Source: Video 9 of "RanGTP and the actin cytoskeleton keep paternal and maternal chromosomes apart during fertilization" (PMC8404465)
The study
The authors film living mouse eggs during fertilization and the completion of maternal meiosis II, following maternal and paternal (sperm-derived) chromosomes and testing what influences where they are located in the cell.

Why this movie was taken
Sperm heads, separated from their tails, were injected (ICSI) just underneath the egg surface close to the maternal chromosomes. Left panel: control egg in DMSO. Right panel: egg in Latrunculin B (LatB), an F-actin inhibitor. The greyscale signal is mCherry-MBD-NLS, a DNA-binding marker that labels both maternal and paternal chromosomes; F-actin is not shown. Yellow arrowheads mark paternal chromosomes. The two eggs were imaged on different microscopes, so brightness cannot be compared between panels. One frame every 3 min; the printed clock runs from -12 to 180 min, with 0 the time when maternal chromosomes reach the spindle pole. No scale is given.

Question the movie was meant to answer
How do paternal chromosomes placed near maternal chromosomes behave over time relative to them, and does F-actin inhibition make a difference?

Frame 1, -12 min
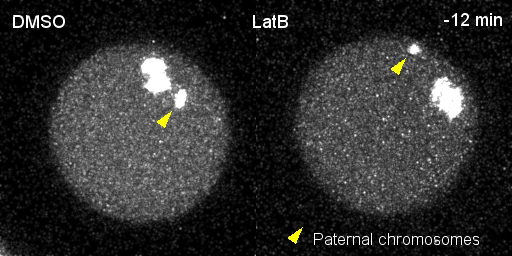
A fertilized mouse egg must halve its maternal chromosomes while keeping the sperm's whole set. Before fertilization, the egg waits in metaphase II with an acentrosomal spindle near its cortex. Sperm factor PLCζ normally triggers calcium oscillations, cyclin B and securin are destroyed, and sister chromatids separate. Actin-dependent spindle rotation then lets one set leave in the second polar body. In other work, Ran-GTP around chromatin organizes an actomyosin cap on the nearby cortex, and sperm chromatin can do this too. Paternal chromosomes placed this close therefore risk being captured by the maternal spindle or expelled with the polar body. LatB tests whether F-actin affects that risk.

mCherry-MBD-NLS binds methylated DNA. In the control, the maternal chromosomes form two touching masses, one nearer the cortex, consistent with early anaphase II; the small, still compact paternal chromatin lies beside the inner mass. In LatB, the maternal chromosomes form one broad mass, either not yet separated or seen at an angle that overlaps the sets. The paternal chromatin there sits at the egg edge, roughly a third of an egg diameter away, farther than in the control, so the two eggs do not start from equivalent positions. Neither egg shows a polar body.

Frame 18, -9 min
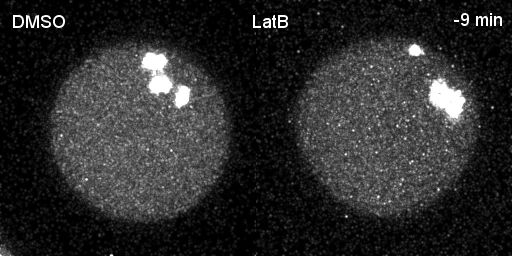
Sister chromatids are separating in both eggs, so neither anaphase onset nor early segregation is blocked by LatB. This is expected if separase has cut the remaining centromeric cohesin and spindle microtubules are pulling the sets apart. In the control, the maternal masses that touched 3 min ago now have a clear gap, crossed only by faint strands, probably trailing chromosome arms. The outer set has moved closer to the cortex. In LatB, the broad maternal mass has become two lobes still joined, which favours the earlier reading that its sets had barely separated.

The control's separation axis points fairly steeply toward the cortex, while the LatB axis looks more oblique to it. That would fit impaired actin-dependent spindle rotation, but one projection this early cannot show it.

Paternal chromatin already begins to swell in both eggs, its bright area growing by roughly half in 3 min, so sperm decondensation is starting alongside anaphase. In the control it stays beside the inner maternal set, and the gap narrows mainly through this growth. In LatB it remains at the cortex. No polar body has formed.

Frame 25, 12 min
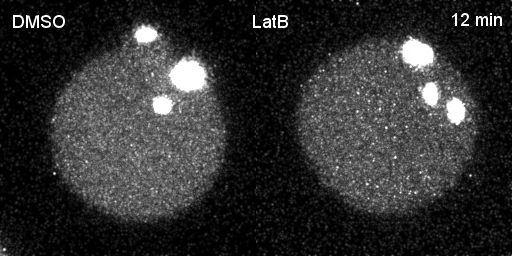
In both eggs the sperm chromatin decondenses as anaphase finishes, but only the control converts chromatid separation into polar body extrusion. Control paternal chromatin nears its full width by about -3 min, whereas LatB takes until about 12 min. LatB therefore does not block decondensation, although it runs later on this clock. The gain in MBD signal fits protamines being replaced by histones and exposing methylated DNA, though saturation exaggerates size.

In the control, the inner maternal set touches or overlaps the already swelling paternal chromatin from about -6 to 6 min. By 12 min they are clearly apart, the maternal set deeper and the paternal chromatin up against the cortex, so this contact did not become lasting capture. Spindle elongation may carry the maternal set inward, while actin-driven flow or cortical attraction may draw the paternal chromatin outward; neither is visible here. The outer maternal set now sits in a bulging protrusion, without a visible furrow.

In LatB, the maternal sets end less than half as far apart as in the control and stay oblique to the cortex, without a protrusion. That strengthens the case for failed rotation. Paternal chromatin barely moves, but it began farther away.

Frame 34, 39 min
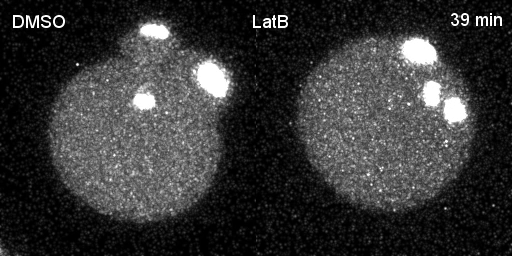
The control egg is now building two separate cortical bulges, which moves its parental genomes further apart. The polar body protrusion has enlarged and narrowed at its base, consistent with a contractile ring closing between the maternal sets, though completed abscission cannot be seen. The cortex bulges over the paternal chromatin from about 15 min as a fertilization cone and stands well clear of the egg by about 20 min, with an indentation on its flank later. In other work, sperm chromatin induces such an actomyosin cap and cone (PMC2746308), probably through Ran-GTP.

Until about 33 min the cone creeps toward the polar body. It then reverses, and by 39 min the paternal chromatin has slid away along the surface, flattening against it. That abrupt reversal fits cortical flow or tension better than steady drift. The retained maternal set shifts the opposite way, beneath the polar body, so its distance from the paternal chromatin nearly doubles. Spindle reorientation or cytoplasmic flow could do this.

In LatB, neither bulge forms and paternal–maternal spacing barely changes. The two maternal sets remain inside, neither separating further nor rotating, as expected if these late steps need F-actin. The paternal chromatin stays at the cortex, so F-actin is apparently not required to hold it there.

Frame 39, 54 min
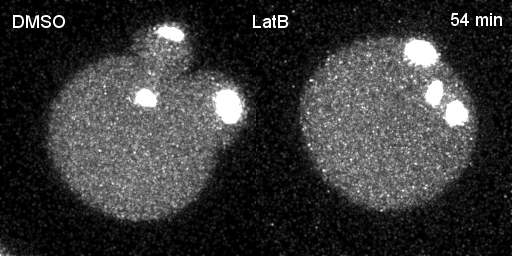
The control egg is now separating its two cortical domains, carrying the paternal chromatin further from both maternal sets. The fertilization cone slides around the egg away from the polar body, mostly after 48 min, while a cleft deepens between them. The cone's far flank is less sharply notched, so it seems to be broadening as well as shifting. The retained maternal set barely moves, and its distance from the paternal chromatin grows by roughly 15%, far slower than before. Actomyosin flow in the cone cortex and ingression of the polar body ring probably drive this. The polar body leans the same way, so some egg rolling may contribute, but rolling alone would not widen the gap between polar body and paternal chromatin. The polar body neck still looks continuous with the egg, so abscission is not established.

The LatB egg remains essentially arrested in arrangement: it forms no bulge, its paternal chromatin stays at the cortex, and its maternal sets barely separate further. The contrast fits an actin requirement for cortical remodelling, though starting positions differed.

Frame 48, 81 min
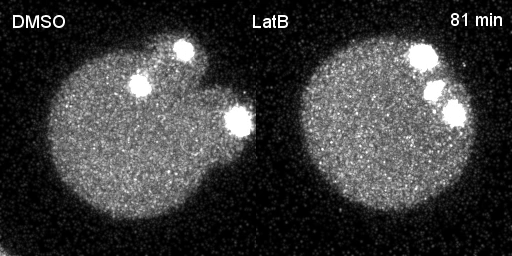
The control egg is still driving its parental genomes apart, now mostly through the fertilization cone. The cone pushes outward with clear notches on both flanks, carrying paternal chromatin near its tip, although the picture edge cuts off its outermost rim. The retained maternal set drifts the other way toward the polar body base. Their spacing grows by about a quarter. Continued actomyosin contraction around the cone would fit.

The polar body swings toward the cone and protrudes less, and its maternal set comes closer to the retained set. It may be settling against the egg, partly retracting or tilting in depth; the still-broad connection leaves abscission unproven. Its distance from paternal chromatin no longer grows, so egg rolling may contribute more than I suggested, although the retained set's opposite shift needs internal movement too. Both maternal sets turn from plates into rounder masses about a fifth wider, which points to chromatin beginning to loosen after anaphase rather than compacting further. Paternal chromatin does not widen with them.

In LatB, maternal separation is unchanged and no cone or polar body forms. Paternal chromatin ends about a sixth closer to the nearer maternal set, the reverse of the control, without clearly merging.

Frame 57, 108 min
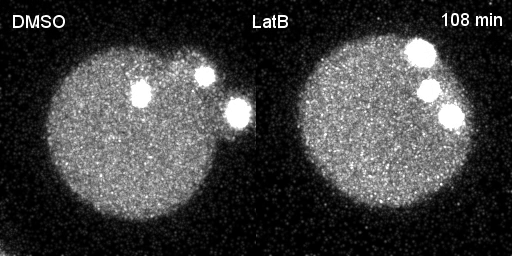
The control egg has stopped driving its parental genomes apart and is remodelling its surface while keeping them separate. The fertilization cone loses volume and narrows at its base as its far flank withdraws and the egg rounds up, although it still stands almost as tall. This is probably early cone regression, as cortical contractility relaxes and cytoplasm returns. Paternal chromatin still sits near its tip, and its distance from the retained maternal set falls slightly.

The polar body swings steadily toward the cone and lies lower against the egg, nearly halving the distance from its chromosomes to the paternal chromatin. This supports settling or tilting, though rolling in depth could contribute. Its chromosomes move away from the retained set by almost a fifth, so they are not rejoining it. Abscission remains unproven.

In LatB, both maternal sets round up and, from about 100 min, begin to enlarge, while their spacing widens by about a tenth. This is probably nuclear re-formation starting, so leaving meiosis does not require the failed cytokinesis. They stay inside beside the cortical paternal chromatin, with no cone, polar body or clear merging.

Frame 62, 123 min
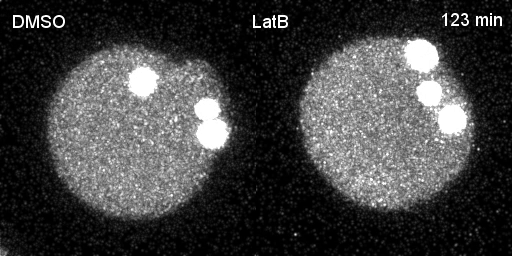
The control egg is now taking its fertilization cone back, so paternal chromatin returns to the main cell body, which supports the earlier reading of cone regression. The bulge shrinks steadily, and by 123 min its flank has blended into an almost round egg outline, with paternal chromatin just inside the edge. Fading Ran-GTP signalling and cortical contractility after meiotic exit would explain this. The distance to the retained maternal set falls by roughly an eighth, yet they remain well apart.

The polar body chromosomes come to abut or overlap the paternal chromatin, while keeping their distance from the retained set. The polar body probably lies over the egg and overlaps in projection; this is not evidence of fusion, and abscission remains unproven.

The retained maternal and paternal masses become larger and rounder, consistent with early pronuclear formation, although saturation exaggerates size and no envelope is visible. In LatB, the chromatin masses enlarge slightly with unchanged spacing, so chromatin remodelling probably continues without cone or polar body formation.

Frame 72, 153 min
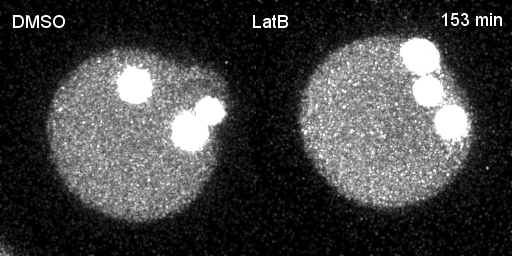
The control egg has switched from holding paternal chromatin at the cortex to releasing it inward. Between 123 and about 135 min, paternal chromatin leaves the surface as the adjacent egg edge draws in, moving roughly a sixth of an egg diameter, then nearly stops. In other work on mouse zygotes, the flattening cone gives the male pronucleus a fast inward push, followed by slower microtubule- and actin-dependent movement (PMC7864974); this burst and pause fit that pattern, though the forces are not visible.

The spacing to the retained maternal set falls by about a sixth, without the two meeting. Polar body chromosomes stay behind in their bulge, which supports the overlap reading and argues against fusion, although the outlines still touch. Abscission remains unproven.

Chromatin masses enlarge and round in both eggs, with paternal the largest, consistent with pronuclear growth, though saturation exaggerates size. In LatB, the two maternal masses end about 15% further apart between centres as they enlarge, a small shift with no inward burst. Paternal and nearer maternal masses now almost touch, mainly through enlargement. With no cone to flatten, no inward push would be expected, and both maternal sets remain inside.

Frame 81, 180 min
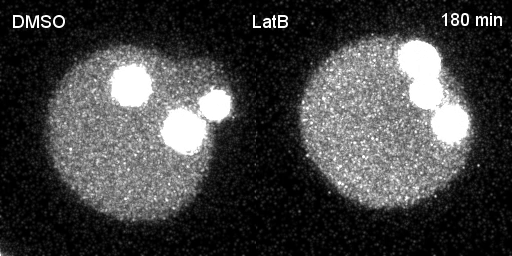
The control egg keeps its parental genomes apart as pronuclear formation continues. Paternal chromatin edges inward while polar body chromosomes move outward, so a thin seam opens between them from about 168 min. They still lie almost edge to edge, but the seam fits overlap or abutment rather than fusion. The nearby egg edge recedes too, so this slow drift may reflect continued rounding or slight rolling as much as active migration. Spacing between the centres of the paternal and retained maternal masses barely changes.

Both retained masses widen by about 13%, against roughly 8% for polar body chromatin. That would fit pronuclei importing material from the large egg cytoplasm and a polar body with less to draw on, but the difference is small and saturation limits the comparison. Abscission remains unproven.

In LatB, all three masses enlarge. Paternal chromatin moves slightly toward the nearer maternal set and their outlines merge, though the image cannot show true fusion. Overall, the control separates parental genomes and forms a polar body; LatB does neither, consistent with an F-actin requirement, although starting positions differed.

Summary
An egg leaving meiosis II must discard half its maternal chromosomes without losing or capturing the sperm's. In the control, the maternal sets separate from -12 min while the paternal chromatin swells, as expected if histones replace protamines. The inner set meets or overlaps this swelling chromatin from about -6 to 6 min, but by 12 min they are apart. A polar body protrusion forms from about 6 min and a fertilization cone from about 15 min. Paternal chromatin rides outward in the cone until 81 min, well away from the retained maternal set, probably through chromatin-induced actomyosin activity. The cone then narrows and flattens, mainly between 108 and 132 min, and paternal chromatin leaves the cortex between 123 and about 135 min. By 180 min it lies inside as a large mass, probably a forming pronucleus, still separate from the maternal one.

In LatB, maternal sets separate, paternal chromatin swells later, and all the chromatin enlarges from about 100 min, but neither cone nor polar body forms. Both maternal sets stay inside, beside paternal chromatin that remains at the cortex.

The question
Partly answered. In the control, paternal chromatin starts beside the inner maternal set (-12 min), separates from it (12 min), reaches roughly four times the starting spacing (81 min), then returns partway (123 and 180 min). In LatB, spacing instead falls, mostly by 12 min as the maternal mass splits toward the paternal chromatin, and outlines merge by 180 min without proof of fusion. F-actin inhibition therefore goes with failure to separate the parental genomes, and in another LatB egg of this study paternal chromatin also joins one maternal set. However, this is one egg per condition, in projection, and the LatB sperm started about twice as far away. Other eggs of the study with sperm injected near the maternal chromosomes, shown without LatB, can also fuse the genomes or send paternal chromatin into the polar body, so one pair cannot show how often actin decides the outcome. Identity after the control's contact rests partly on size. Actin's specific role in escaping capture is not tested cleanly.

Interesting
1. The control's paternal chromatin met the inner maternal set from about -6 to 6 min without lasting capture. It was already swelling, so compactness is an unlikely protection; lack of spindle attachments, an intervening barrier or overlap in depth might explain it. Confidence is low. Three-dimensional imaging with tubulin and kinetochore markers would test this.

2. Chromatin may grow according to its cytoplasmic supply. From 81 to 180 min, control polar body chromatin widens by about half and the retained set by about four fifths, whereas both maternal sets in LatB, sharing one cytoplasm, end within about a tenth of each other in width. Confidence is moderate to low because the signal saturates. Unsaturated volumes, a nuclear import reporter and altered cytoplasmic volume would test this.

3. Paternal chromatin moves inward as the cone flattens, then slows. Cone collapse may push it, though egg rounding could contribute; LatB, with no cone, shows no such burst. Confidence is moderate for the timing and low for the cause. Adding an actin inhibitor after the cone forms, or blocking microtubules separately, while tracking in three dimensions would test this.

